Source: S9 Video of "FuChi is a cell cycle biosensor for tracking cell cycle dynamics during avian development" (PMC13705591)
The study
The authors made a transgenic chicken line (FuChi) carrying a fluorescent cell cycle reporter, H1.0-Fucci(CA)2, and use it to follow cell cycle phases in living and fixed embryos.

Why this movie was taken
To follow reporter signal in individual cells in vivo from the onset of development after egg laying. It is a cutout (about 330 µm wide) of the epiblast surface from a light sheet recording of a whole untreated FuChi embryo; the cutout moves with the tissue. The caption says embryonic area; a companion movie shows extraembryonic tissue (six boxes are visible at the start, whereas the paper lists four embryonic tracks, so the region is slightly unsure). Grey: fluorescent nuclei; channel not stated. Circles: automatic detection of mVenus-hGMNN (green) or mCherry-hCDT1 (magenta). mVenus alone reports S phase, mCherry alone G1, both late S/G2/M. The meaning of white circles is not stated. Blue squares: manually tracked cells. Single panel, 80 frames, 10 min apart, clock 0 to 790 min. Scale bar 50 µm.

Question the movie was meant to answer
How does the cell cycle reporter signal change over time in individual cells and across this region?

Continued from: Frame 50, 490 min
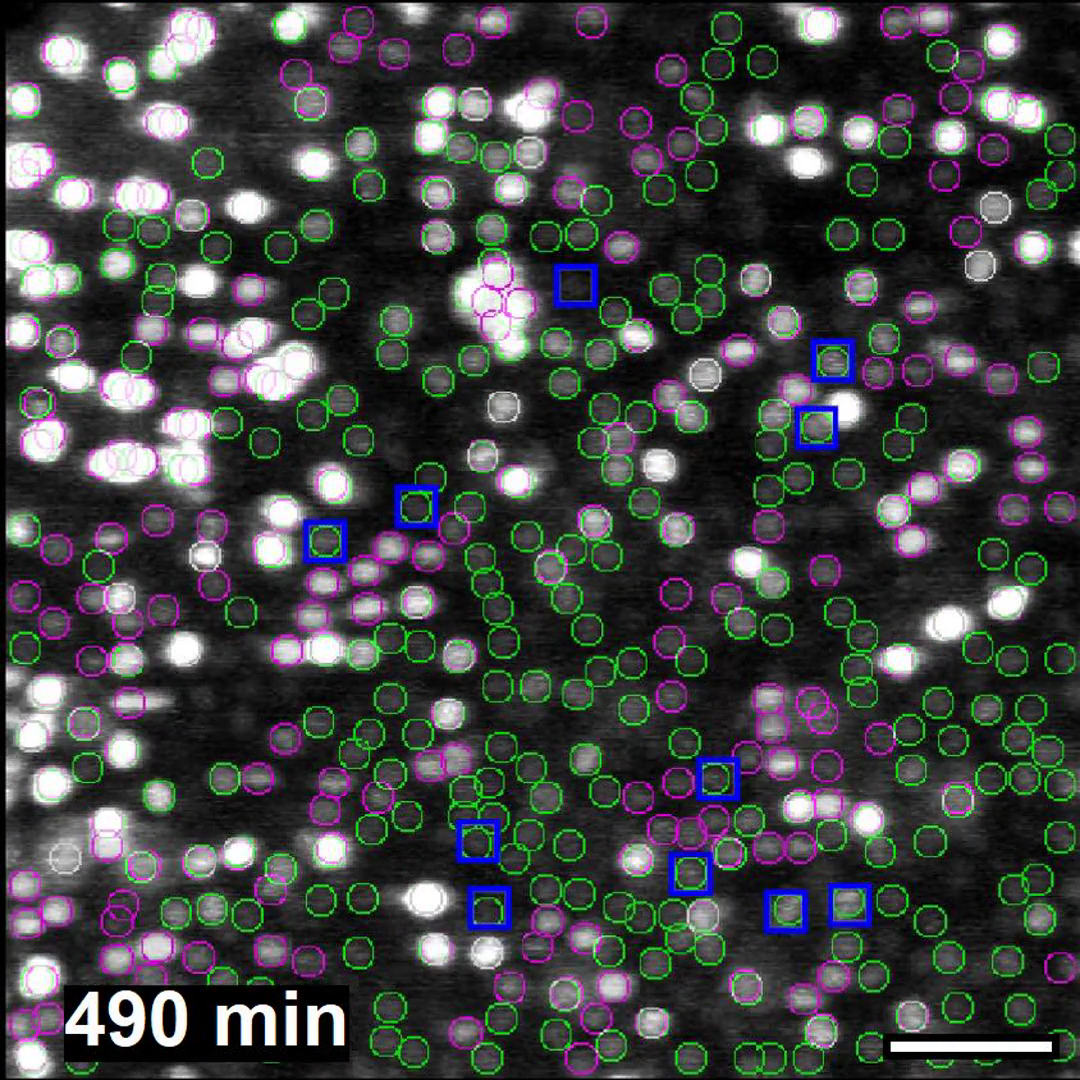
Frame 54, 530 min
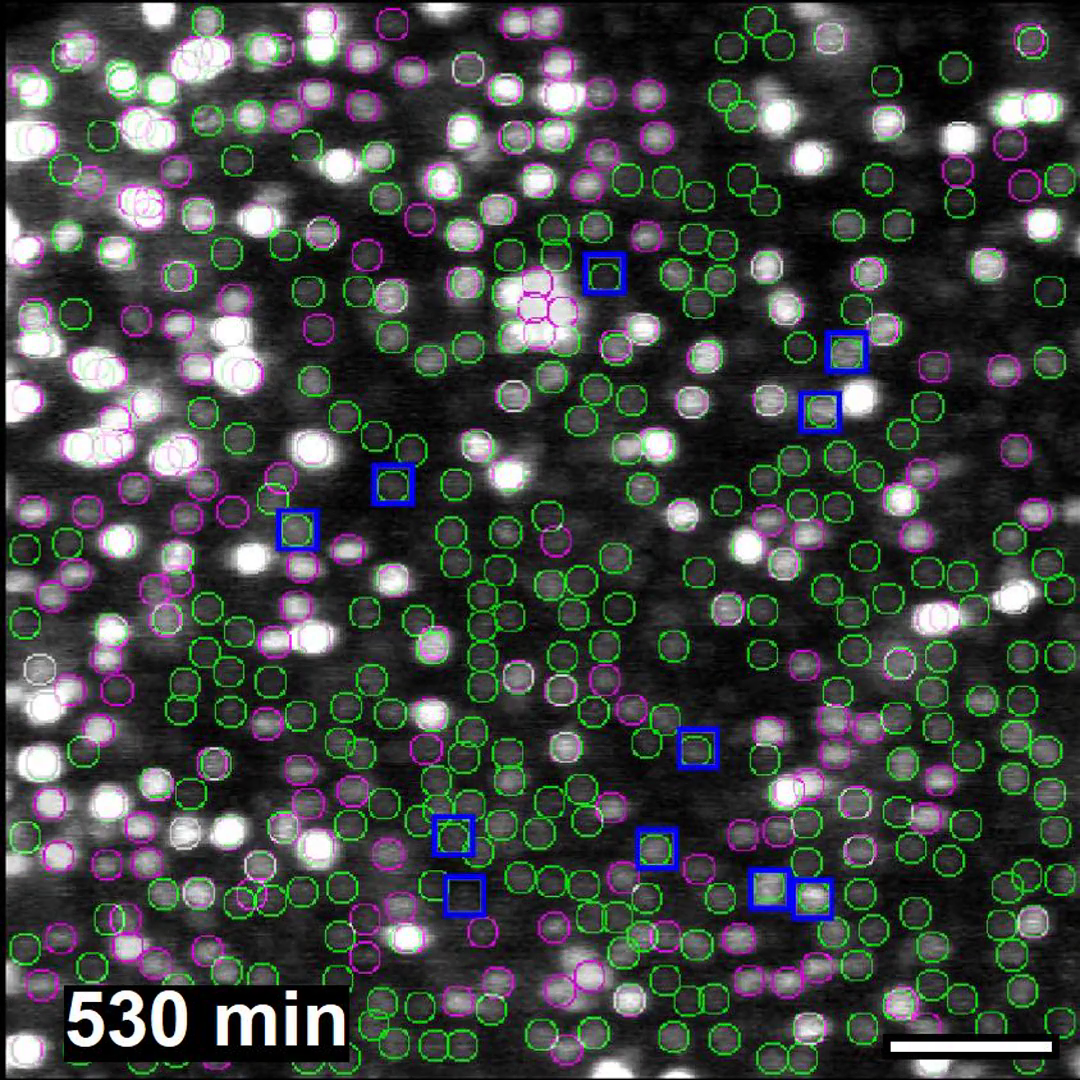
All eleven tracked daughters have now shown mVenus-hGMNN. The upper-left daughter, the last dark one, gains it by about 510–520 min and keeps it at 530, roughly 150 min after losing mCherry-hCDT1. One lowest sister remains intermittent and is undetected at 530, so its geminin is still near threshold, weakening my claim that its signal was established. The lower of the lower-right pairs brightens clearly in both sisters, as expected if geminin accumulates while APC/C-Cdh1 stays off. No tracked daughter clearly regains mCherry, so none has demonstrably reached late S/G2.

Beside the left sisters, the earlier mCherry-only cluster thins abruptly by 520 min, when at least three nuclei lose hCDT1 about 100 min after the cluster formed, probably at S entry. An adjacent bright cell disappears by 510 and gives way to an mCherry-only pair about 15 µm apart. Another, near the lowest sisters, becomes haze before a similar pair appears at 530. Mitosis and probable S entry therefore overlap locally.

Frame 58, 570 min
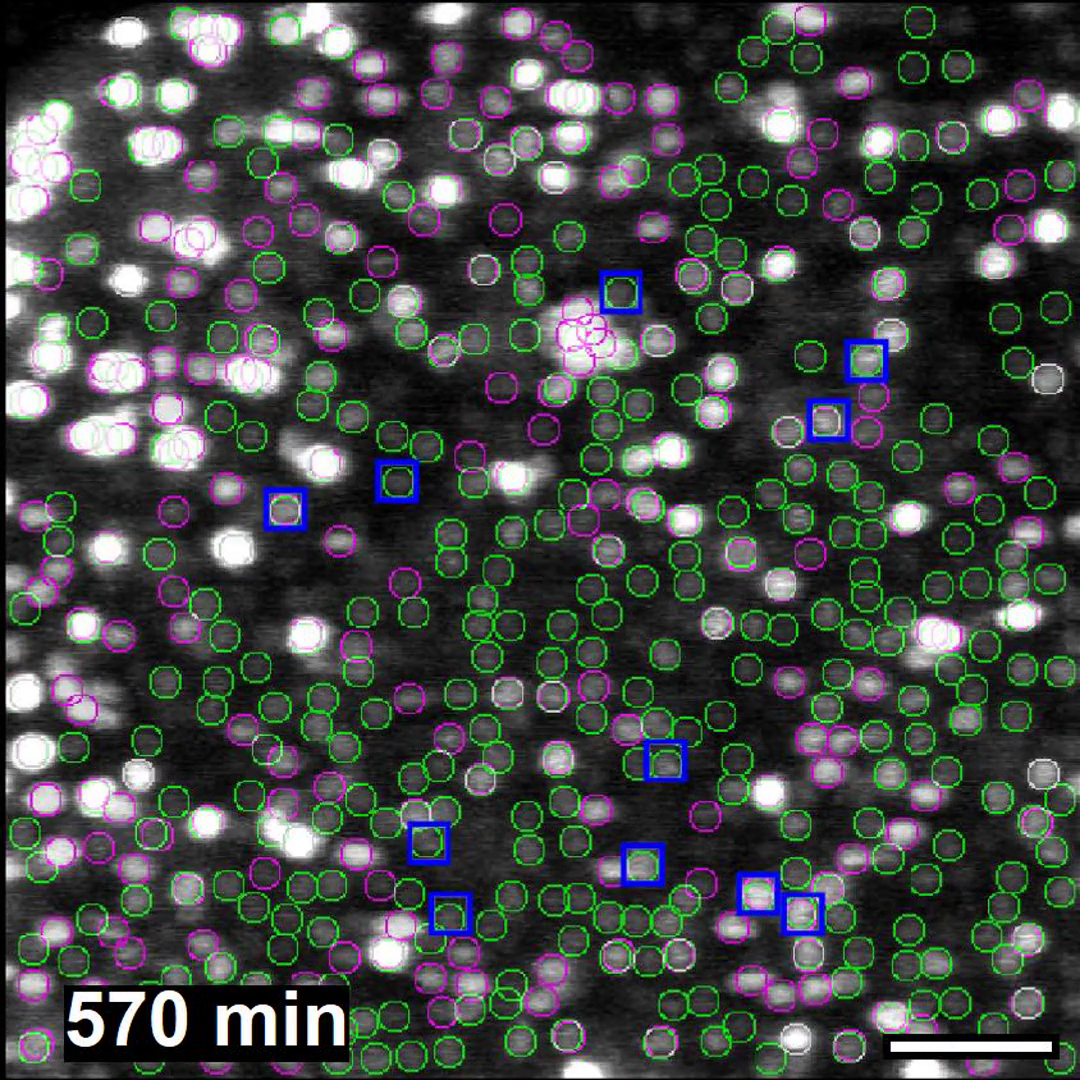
The first tracked daughters are now regaining mCherry-hCDT1 while keeping mVenus, as expected when CUL4-DDB1 activity falls in late S/G2. One left sister gains mCherry by 550 min and keeps it to 570. The lower of the lower-right pairs makes a similar change around 550 and brightens, and at least one upper-right sister carries both by 570. The other left sister still has mVenus alone, so sisters can diverge. The mVenus-only stretch differs (about 140 min in the left sister, 230 in the lower-right pair), but both families lacked mCherry for roughly 4.5–5 h. That mCherry-free interval is probably the better S-phase estimate, because geminin detection lags variably.

Mitosis continues. The bright cell beside the upper-right sisters disappears by 560 and gives way to an mCherry-only pair about 11 µm apart. Well above the left sisters, another cell dims at 550 and two mCherry-only nuclei about 15 µm apart occupy its place at 570.

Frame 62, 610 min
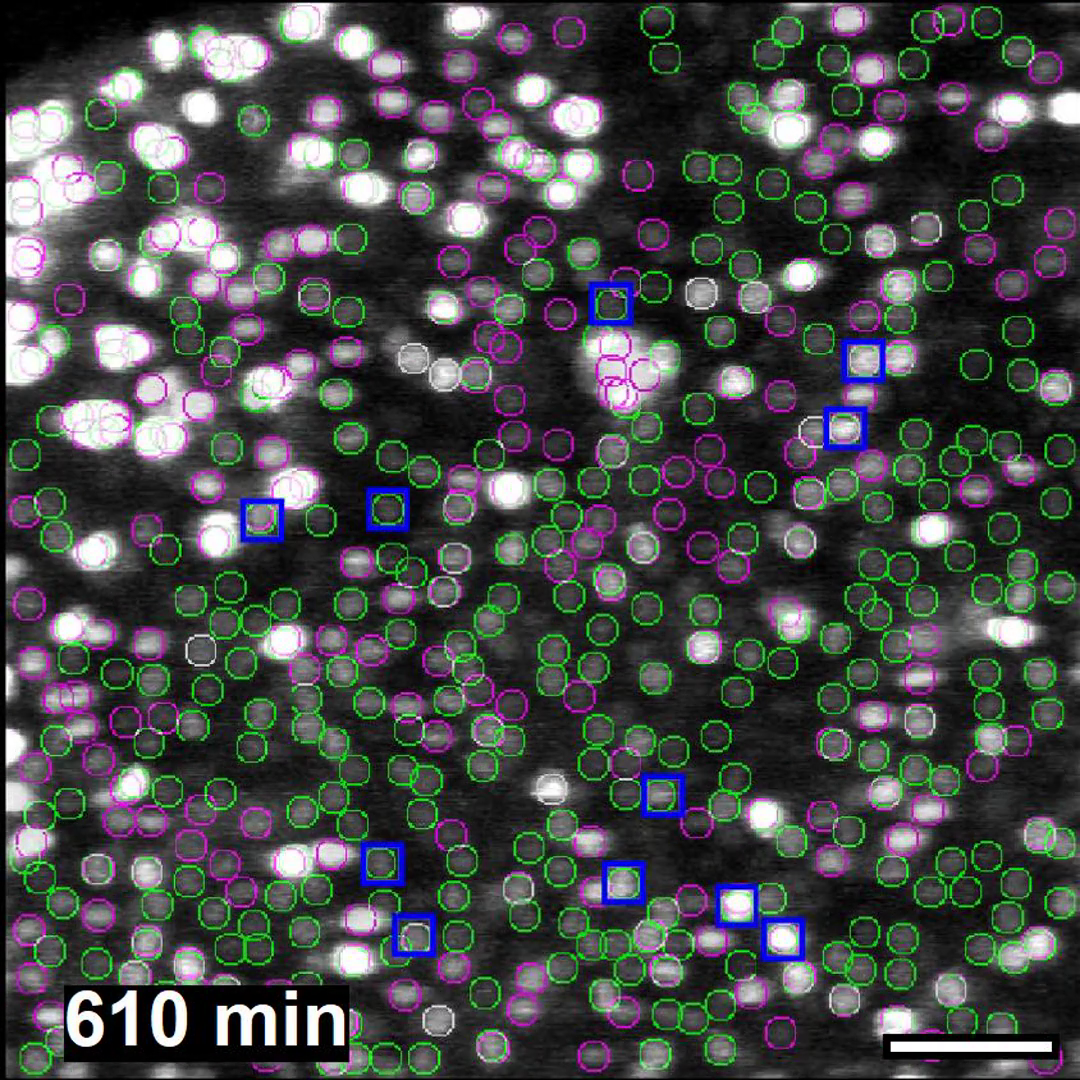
The oldest daughters are now moving deeper into late S/G2, building both reporters toward the brightness their mothers had before division. The lower of the lower-right pairs brightens most: one sister leads by 590–600 min and both are very bright at 610, a sharp rise after hours of slow mVenus gain. This suggests that returning mCherry-hCDT1 adds to accumulating geminin. Both upper-right sisters now carry both reporters and brighten too. The left sisters still differ, one keeping mCherry and the other mVenus alone. No tracked daughter has divided, so the earliest families' second cycle already exceeds 7 h.

Above the left sisters, one compact mCherry-only signal resolves into two nuclei by 580–590, about 15 µm apart at 610, probably newborn G1 sisters separating. Near the right edge, a bright cell fades to haze by 600, probably mitosis. Below the drifting clump, bright cells disappear while about ten dim mCherry-only nuclei appear; some may be daughters, but no parentage is resolved, and weak mCherry crossing threshold could contribute.

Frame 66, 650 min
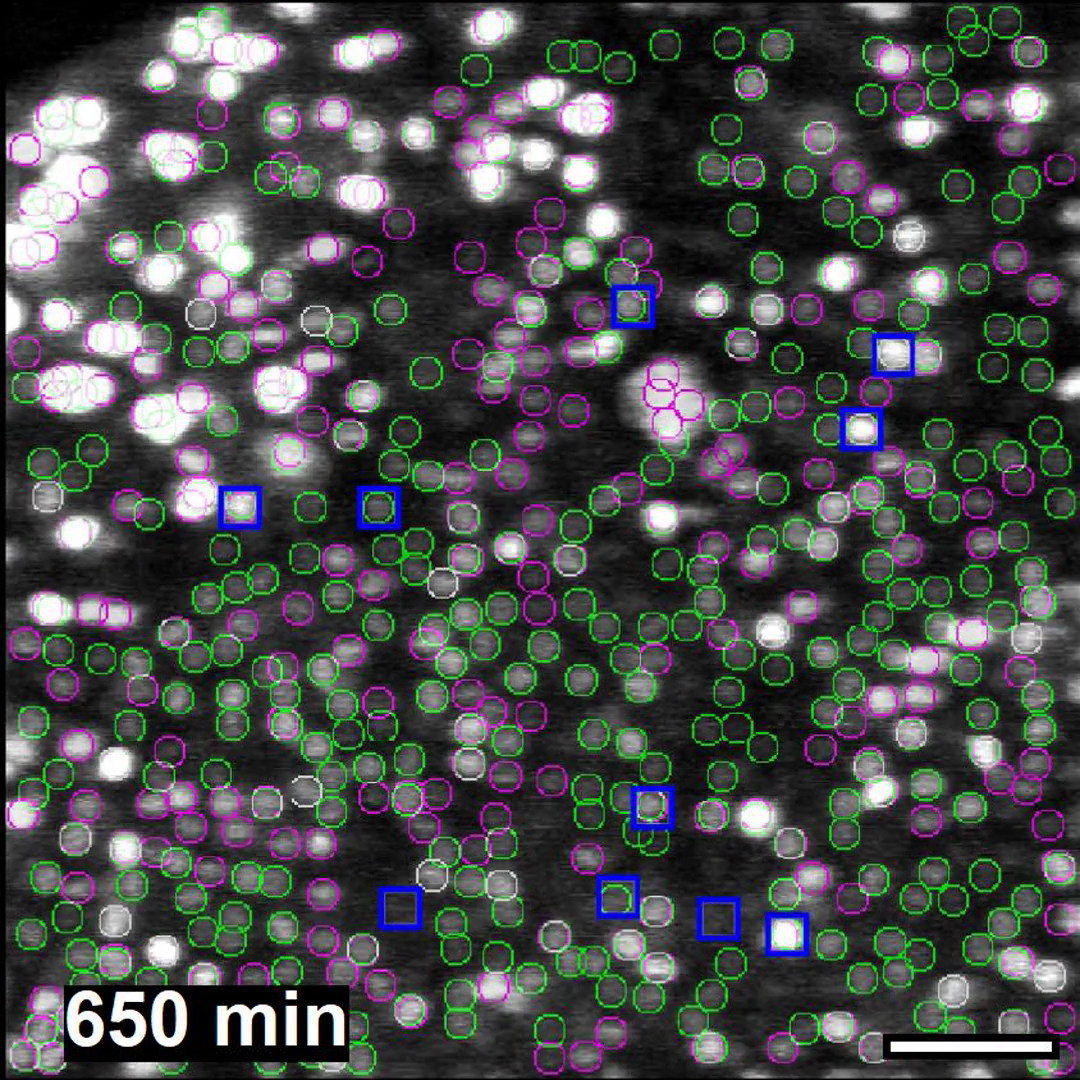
Two of the oldest tracked daughters are probably entering their second mitosis. In the lower of the lower-right pairs, the leftmost sister is bright until 620 min, dims at 630, and is dark at 640–650 as the other stays bright. The remaining lowest sister shows both reporters between 610 and 630, mVenus alone at 640, and nothing at 650. Both repeat the mothers' fading at presumed nuclear envelope breakdown, but no daughters are resolved yet. If so, these cycles took about 8 h. The lower-right cell spent roughly 80–90 min between mCherry-hCDT1 return and mitosis; the first upper-left cell held both reporters for over three hours, so this shorter phase modestly supports an initial G2 hold.

Both upper-right sisters brighten, as does the left sister with mCherry; her sister stays dim with mVenus alone. In the other lower-right pair, one sister brightens until 640 and then drops abruptly, through mitosis or a tracking slip. The other lowest sister is no longer tracked.

Beside the brighter left sister, a bright cell becomes a halo by 640–650, probably in mitosis.

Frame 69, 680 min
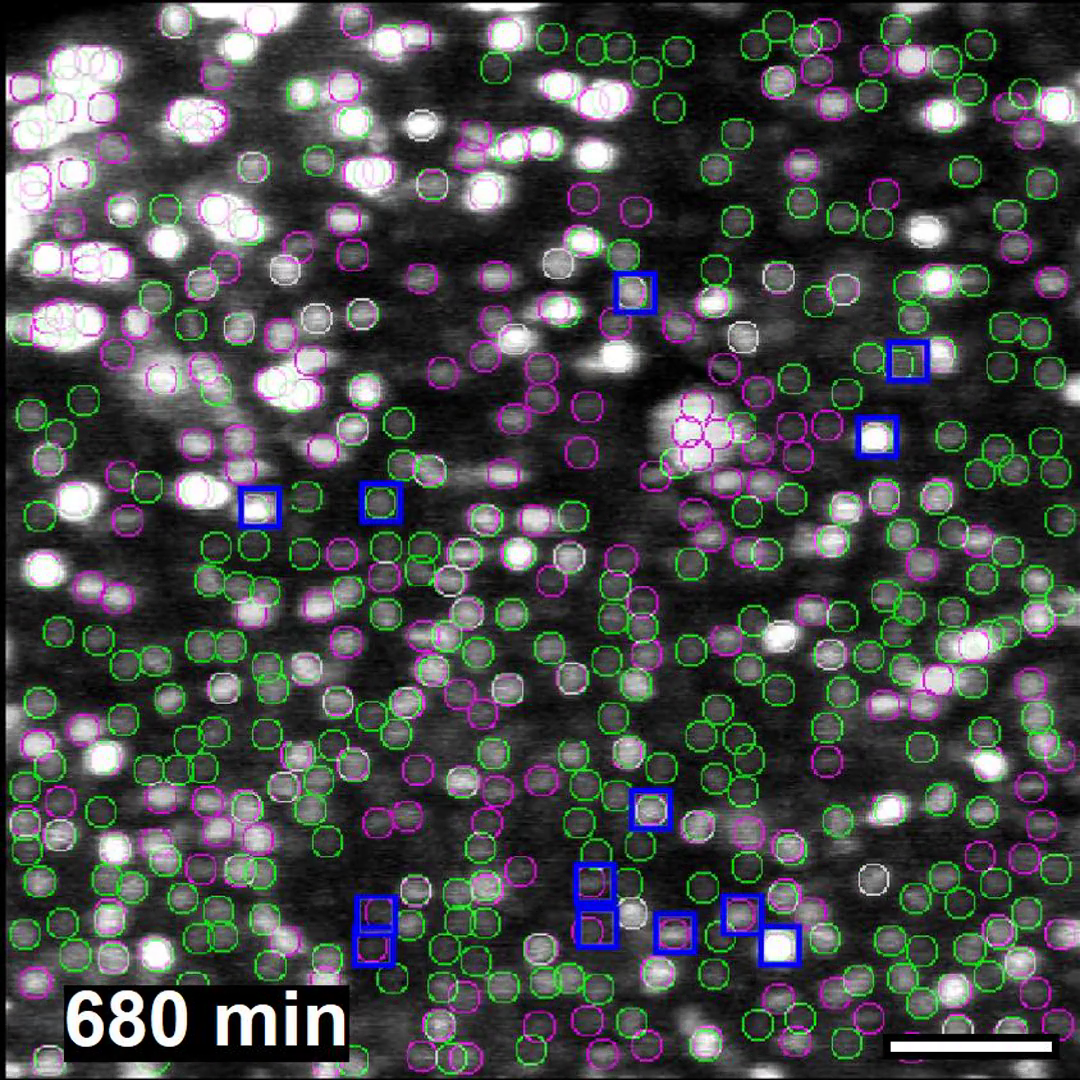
A second round of division is now confirmed in three tracked first-generation daughters. Two tracked nuclei dark at 650 min are sister pairs by 660, and the cell whose signal had dropped abruptly is a pair by 670, so that drop was mitosis rather than a tracking slip. First to second division therefore takes roughly 8–8.7 h here. All six new sisters carry mCherry without mVenus by 680. The rightmost pair shows it by 660 and the leftmost only at 680, consistent with hCDT1 re-entering daughter nuclei as APC/C-Cdh1 keeps geminin low. The rightmost sisters spread from about 14 to 21 µm apart.

The cell beside them still holds both reporters brightly. One upper-right sister fades at 670 and stays dim, probably entering mitosis, while her sister stays bright. The left sisters remain split, one bright with both reporters and the other with mVenus alone.

The halo cell near the left sisters becomes two mCherry-only nuclei by 670, confirming mitosis, and a bright cell above them spreads into haze.

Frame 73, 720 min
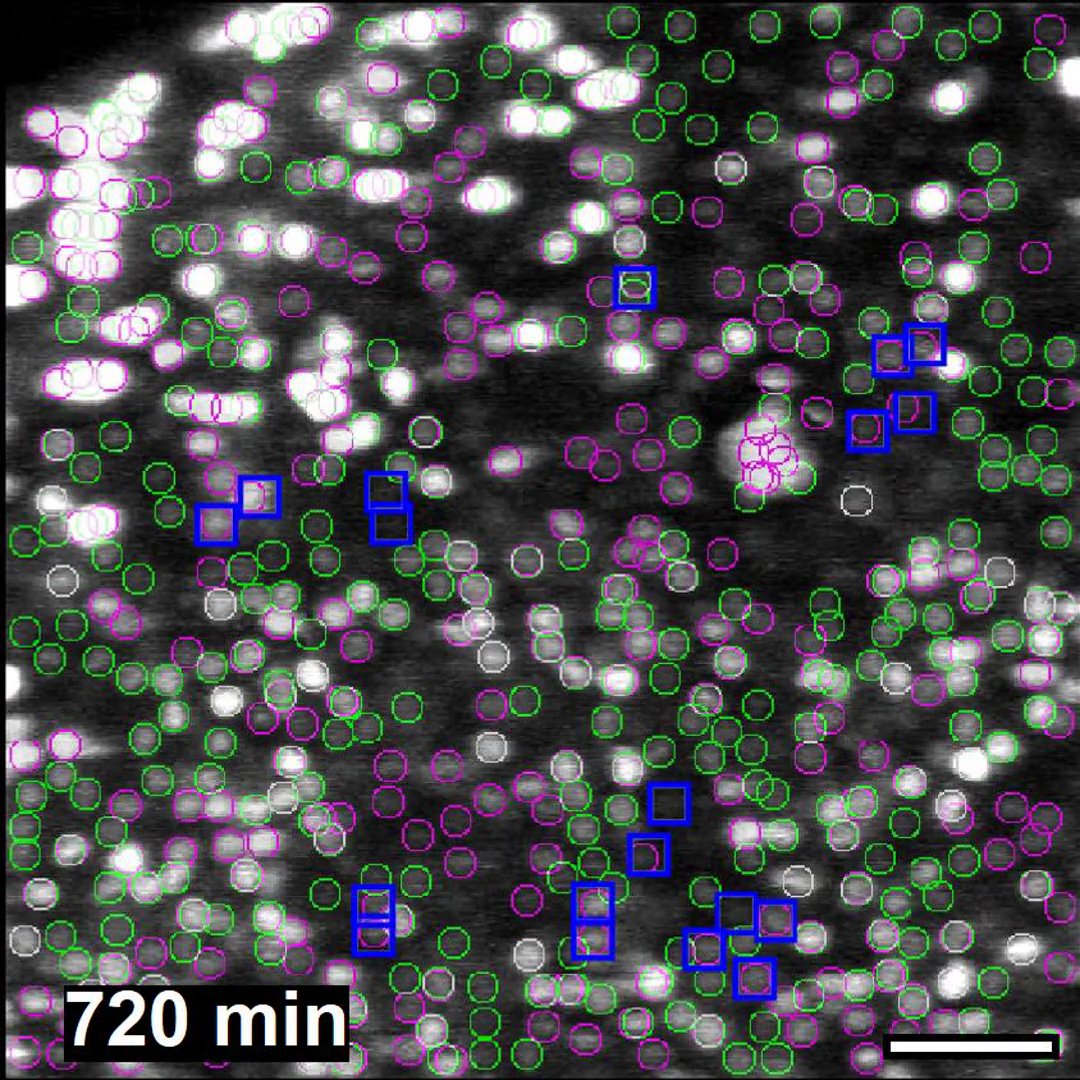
The second division is now sweeping through the tracked families: six more first-generation daughters have divided, making nine of ten. One upper-right sister is a pair by 690 min and the other by 710. Both left sisters and the second sister of each lower-right pair, both of which fade at 690, are also pairs by 710. These cells took roughly 9–9.5 h between divisions, about half an hour to an hour longer than the earliest ones, and sisters divided 0–50 min apart.

Most new daughters carry mCherry alone by 720, as expected in G1, but the pair from the dimmer left sister shows neither reporter. Their mother also went dark at 690 without detectable mCherry. My reading of that sister as lagging in S phase now looks wrong; her hCDT1 was probably below detection in late S/G2.

The upper-left daughter, bright through 710, dims at 720, perhaps starting mitosis. Above the left sisters, the hazy cell gives way to two adjacent mCherry-positive nuclei by 690, probably its daughters.

